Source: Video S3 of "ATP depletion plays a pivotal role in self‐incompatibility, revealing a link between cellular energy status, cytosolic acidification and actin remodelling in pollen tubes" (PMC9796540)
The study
The authors use Arabidopsis thaliana pollen carrying PrpS, the pollen self-recognition protein of the poppy Papaver rhoeas. Adding the matching poppy stigma protein, PrsS, to such pollen sets off the self-incompatibility response. They follow ATP, cytosolic pH and actin in living pollen tubes grown in liquid medium.

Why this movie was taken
It is the untreated reference, with no PrsS added, for comparison with tubes after self-incompatibility is induced. One pollen tube of a 'rapid' line co-expresses PrpS1, the ratiometric pH sensor pHGFP and the actin marker Lifeact-mRuby2; only the pH ratio image is shown. Confocal ratio imaging (405/488 nm excitation), calibrated with propionic acid. Colour gives cytosolic pH, from blue (6.3, more acidic) through green (about 7.1) to red (7.9, more alkaline). Single panel; the rounded end at the right is the tip and the length behind it is the shank. The printed clock runs from 00:00 to 02:00, read as min:s; 9 frames, so about 15 s apart if evenly spaced. The scale bar length is not stated for the movie.

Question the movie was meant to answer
How is cytosolic pH distributed along and across an untreated pollen tube, and does the distribution change over time?

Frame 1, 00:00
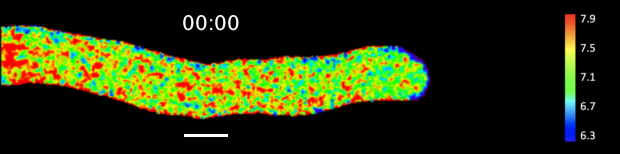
A pollen tube is a single cell that carries sperm toward the ovule by elongating only at its tip. Actin cables in the shank deliver secretory vesicles forward, exocytosis at the dome adds membrane and wall, and turgor stretches the new wall. Proton traffic is part of this polarity: in wild-type Arabidopsis tubes, net proton flow is inward at the tip and outward from about 15–20 µm back, where plasma-membrane H+-ATPases sit, so the tip is more acidic than the shank (PMC7224221). Cytosolic pH in turn influences actin-binding proteins and enzymes. Here pHGFP reports that pH in a PrpS1 tube that has met no PrsS, setting the baseline against which self-incompatibility will be judged.

The cytosol is now near neutral to mildly alkaline, averaging about 7.3 in the shank, as expected of a healthy, energised cell. The apical cytoplasm reads slightly lower, near 7.1, and the rearmost shank is the most alkaline, about 7.4. A thin rim around the dome falls to the bottom of the pH scale, about 6.3, so its true value cannot be read. The rim fits proton entry at the apex, though weak edge signal or tip movement between excitations could exaggerate it. The fine mottling is probably largely ratio noise rather than pH microdomains. One frame cannot show whether the tube is growing.

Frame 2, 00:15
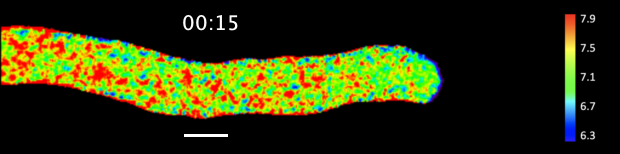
The tube is growing: its apex has moved forward by about a quarter of the tube's width in 15 s while the shank behind has kept its outline, so extension is confined to the dome. If the tube is the usual 5–6 µm across, that is very roughly 5 µm/min, a vigorous rate. Such growth requires continued vesicle delivery and exocytosis, probably still powered by intact actin and ATP supply, although neither is imaged here.

The pH pattern travels with the tip. The low-pH rim now lines the new dome, and cytoplasm where the old rim lay reads near 7.1, as expected if proton entry is tied to the growing apex. Tip advance between the two excitations could produce part of that rim. Behind it, the apical cytoplasm stays near 7.1 and the shank mildly alkaline, with no overall shift. The mottling has rearranged, which fits noise, perhaps with some streaming, rather than fixed pH domains.

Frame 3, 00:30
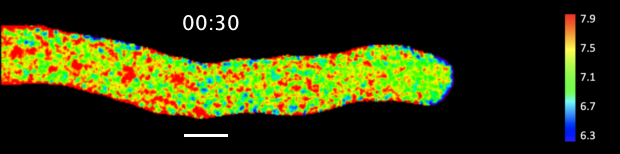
The tube keeps growing by tip extension: its apex has advanced by roughly another fifth of the tube's width, close to the previous step, while the shank keeps its outline. The shoulder away from the scale bar moved forward slightly more than the pole and the shoulder facing the scale bar slightly less, so the front is flatter and tilted a little. Small changes in where new membrane and wall are added, or in how readily the wall yields, could do this.

The low-pH rim has again moved with the dome, while cytoplasm replacing its former position reads about 7.1–7.4. Sustained proton entry at the surface, confined by buffering and proton export, could keep such a rim thin. It is now thinnest beside the pole and broader on both shoulders, which might reflect uneven influx. Tip movement between excitations explains this poorly, because only one of those shoulders moved farther than the pole; weak edge signal remains possible. The apical cytoplasm looks slightly more alkaline just behind the rim and farther back, though within the mottling. The shank stays mildly alkaline, so the cell is holding its overall pH while it grows.

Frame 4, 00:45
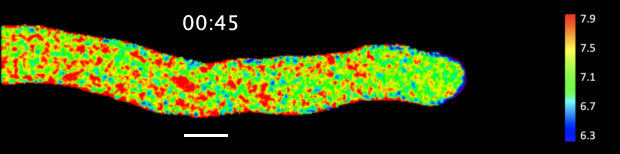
The tube continues steady tip growth: its apex advances about another fifth of its width, as in the previous interval, and the shank keeps its outline. The flattened front has become rounder and slightly narrower, because the pole kept its pace while the shoulder facing the scale bar lagged. Wall addition and yielding are therefore probably being redistributed around the dome, a small shape correction rather than a change of direction or pace.

The low-pH rim moves with this new surface and still surrounds the dome, thin beside the pole and broader on the side facing the scale bar. That side did not advance faster than the rest, so tip motion between excitations does not explain the unevenness well. Uneven proton influx is possible, but so is weak signal at the curved edge.

Just behind the rim, the apical cytoplasm averages near 7.1; the slight alkaline shift suggested at 00:30 did not build, so it was probably fluctuation. The shank stays more alkaline, so the cell maintains its tip-to-shank difference as it grows.

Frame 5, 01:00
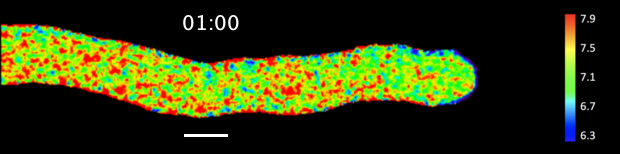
The tube keeps up its steady tip growth. Its apex advances about another fifth of its width, so over the first minute it has gained a little under one tube width, with no sign of stalling or strong growth pulses at this sampling. The dome stays rounded, and the surface that was its shoulders is now side wall, as expected when new wall stiffens as it leaves the apex.

The low-pH rim has moved onto the new dome and is now similarly wide on both shoulders. The earlier unevenness was therefore probably transient or edge noise, which weakens the case for lasting lopsided proton influx. Farther back, low values along one flank and high values along the other persist; a slight offset between the excitation images could cause this, and might exaggerate the rim too.

A few alkaline patches appear behind the dome, but the apical cytoplasm remains near 7.1–7.3, below the shank. The cell is holding its pH pattern as it grows.

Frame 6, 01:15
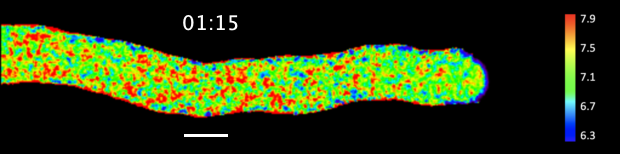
The tube is still growing at its steady pace, adding roughly another fifth of its width at the apex for about one full tube width since the start, while the shank keeps its outline. Vesicle delivery, wall yielding and turgor therefore probably remain matched. A small step now marks where the dome meets the flank away from the scale bar; this could be slightly uneven wall expansion, but weak signal at the edge is as likely.

The cytosol reads slightly more acidic along the whole tube: the apical cytoplasm falls from about 7.15 to 7.05, and the shank within a few tube widths of the tip from about 7.35 to 7.2. A small excess of proton entry over export could do this, but so could a change in focus or in the balance of the two excitation signals. The longitudinal difference survives, so the cell still keeps its shank more alkaline than its apex.

The low-pH rim has moved onto the new dome and is continuous across the pole, consistent with proton entry that follows the growth zone, though movement between excitations could still contribute. Just inside it, the pole cytoplasm averages about 7.2, only a little above the region behind, so there is no sign of an organised alkaline band.

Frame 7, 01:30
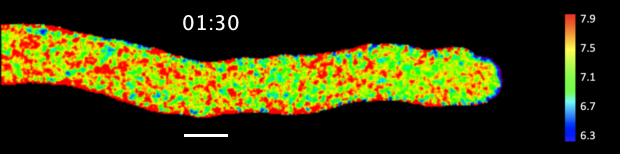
The tube is still elongating at its tip, adding about a quarter of its width in this interval, within or just above the range of earlier steps. The step on the flank away from the scale bar has stayed almost in place while a narrower dome has extended beyond it. It is therefore more likely a real shape change than the edge noise I suggested at 01:15: probably wall that stiffened after the growth zone briefly narrowed or shifted.

The cytosol reads more alkaline, most of all at the apex. The apical cytoplasm rises from about 7.05 to 7.4, while the shank rises by only about 0.1–0.2 to a similar value, so the usual tip-to-shank difference has almost disappeared. Reduced proton entry at the apex, or export exceeding it, could do this. Part of the rise reverses the dip at 01:15, and focus or a change in the two excitation signals could also contribute, although its concentration at the apex fits a uniform signal change less well. If real, it is mild alkalinisation, not acidification, and growth has not slowed. Whether it lasts needs later frames.

The low-pH rim has again followed the dome. It narrows beside the pole but still crosses it, and has receded from part of the flank facing the scale bar.

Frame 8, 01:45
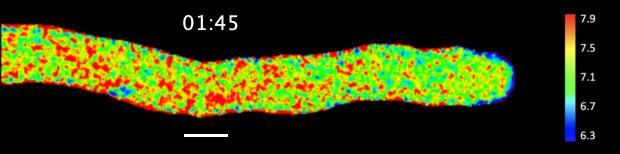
The tube is still extending at its apex, by a little under a quarter of its width, and its front cytosol has drifted back toward its earlier pH. The apical cytoplasm averages about 7.2 again, down from 7.4, and the shank within a few tube widths of the tip falls equally, to about 7.25, while the shank farther back stays near 7.4. The rise at 01:30 was therefore transient toward the tip, either a brief imbalance between proton entry and export or a focus or excitation fluctuation. The tip-to-shank difference has returned, but only against the rear of the shank. Growth kept its pace through it.

The low-pH rim remains continuous across the pole and is broader there and on the shoulders, so its thinning beside the pole at 01:30 did not mark a lasting loss of proton entry. Its waxing and waning could also reflect weak edge signal.

The step on the flank away from the scale bar has softened because the surface just ahead of it now lies farther out. This weakens my idea of stiffened wall locked behind a narrowed dome: that wall was probably still yielding, or dim edge cytoplasm was missed. A small low-pH patch far back in the shank appears only in this frame.

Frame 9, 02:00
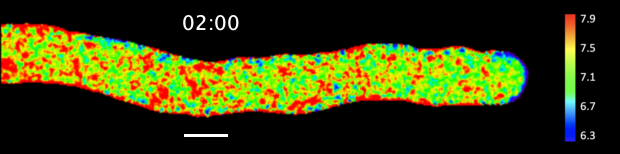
The tube ends the movie still growing, with its pH pattern intact. Its apex adds just under a quarter of its width, making roughly one and three-quarter widths in two minutes, so wall supply and turgor-driven expansion have probably stayed matched.

The low-pH rim again lines the new dome. Parts of both flanks it occupied at 01:45, just behind the dome, now read above 7.5 at their edge. This is not a new event: the flank facing the scale bar has turned high within about one tube width of the tip throughout, and the shank's outermost edge usually reads above the cytoplasm beside it. It is probably an edge effect. In Arabidopsis, net proton export begins only 15–20 µm from the tip (PMC7224221), about three tube widths if this tube is of usual size, so pumps taking over here is unlikely. The apical cytoplasm averages near 7.2, below the patchier shank at 7.3–7.5, and the small low-pH patch farther back has gone, so it was probably noise.

Untreated, this cell holds its cytosol near neutral to mildly alkaline, with only transient fluctuations. In poppy pollen, self-incompatibility drives cytosolic pH to about 6.4 within 10 min and 5.5 by an hour (PMC11530775), far outside this baseline.

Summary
A pollen tube elongates by adding membrane and wall at its dome while turgor stretches the new wall. In Arabidopsis tubes, proton entry at the tip and pumping from the shank maintain a pH difference linked to growth (PMC7224221). Here, a PrpS1 tube that met no PrsS grew in every interval from 00:00 to 02:00, by 0.19–0.24 tube widths each time and roughly one and three-quarter widths in all, while the older shank kept its outline. Its front flattened slightly at 00:30, was rounder by 00:45, and formed a step on one flank at 01:15–01:30 that later softened, all without slowing growth. pHGFP reported a near-neutral to mildly alkaline cytosol: about 7.1–7.2 on average in the apical cytoplasm, rising gradually to 7.3–7.5 in the shank, with a thin rim at the bottom of the scale, about 6.3, that moved onto each new dome. A small dip at 01:15 was followed by a rise at 01:30, strongest at the apex, which had partly reversed by 01:45 and mostly by 02:00. Proton entry and export therefore probably stayed near balance. Actin, vesicles and proton fluxes were not shown.

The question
The movie answers this partly. Along the tube, the shank is mildly alkaline and patchy, the apical cytoplasm about 0.2–0.3 lower, and the dome edge lowest; 00:00, 01:00 and 02:00 show this best. The distribution moves forward with the tip but shows no sustained shift; at 01:30 the tip-to-shank difference briefly almost vanished. Across the tube, the interior is nearly flat. The outermost edge of the shank usually reads higher than the cytoplasm beside it, and the flank facing the scale bar reads about 0.2–0.3 above the other in most frames, a stable asymmetry that image offset or weak edge signal could explain. The mottling does not persist between frames and is probably largely noise. The rim's true pH is uncertain, because it lies at the end of the scale and edge signal may be weak. One tube over two minutes cannot show how typical this is.

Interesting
1. The low-pH rim follows the dome. Tip movement between excitations is not needed to make one: in the paper's self-incompatibility movie (Video S4), a low rim also lines the tip of a tube that has stopped advancing. It could be lasting proton entry or an edge effect; that tube is also acidifying, so the comparison is imperfect. I am confident that the rim follows the tip, but unsure of its pH and cause. Simultaneous dual-excitation imaging, a membrane-anchored pH sensor and proton-flux probes could test it.

2. Growth kept its pace through the apparent pH rise at 01:30, when the tip-to-shank difference nearly disappeared; that interval held the longest step. Extension may therefore tolerate brief changes in cytosolic pH and its gradient, although across Arabidopsis tubes the gradient correlates with average growth rate (PMC7224221). Confidence is low, since a focus or excitation change could mimic part of the rise. Faster imaging with a pH-insensitive reference, then small imposed pH shifts, would test it.

3. The dome changed shape while advancing steadily, suggesting that sites of secretion or wall yielding shift and are then corrected. I am moderately sure of the small flattening, less sure of the step. Imaging a membrane marker with labelled exocytosis and pectin would test it.

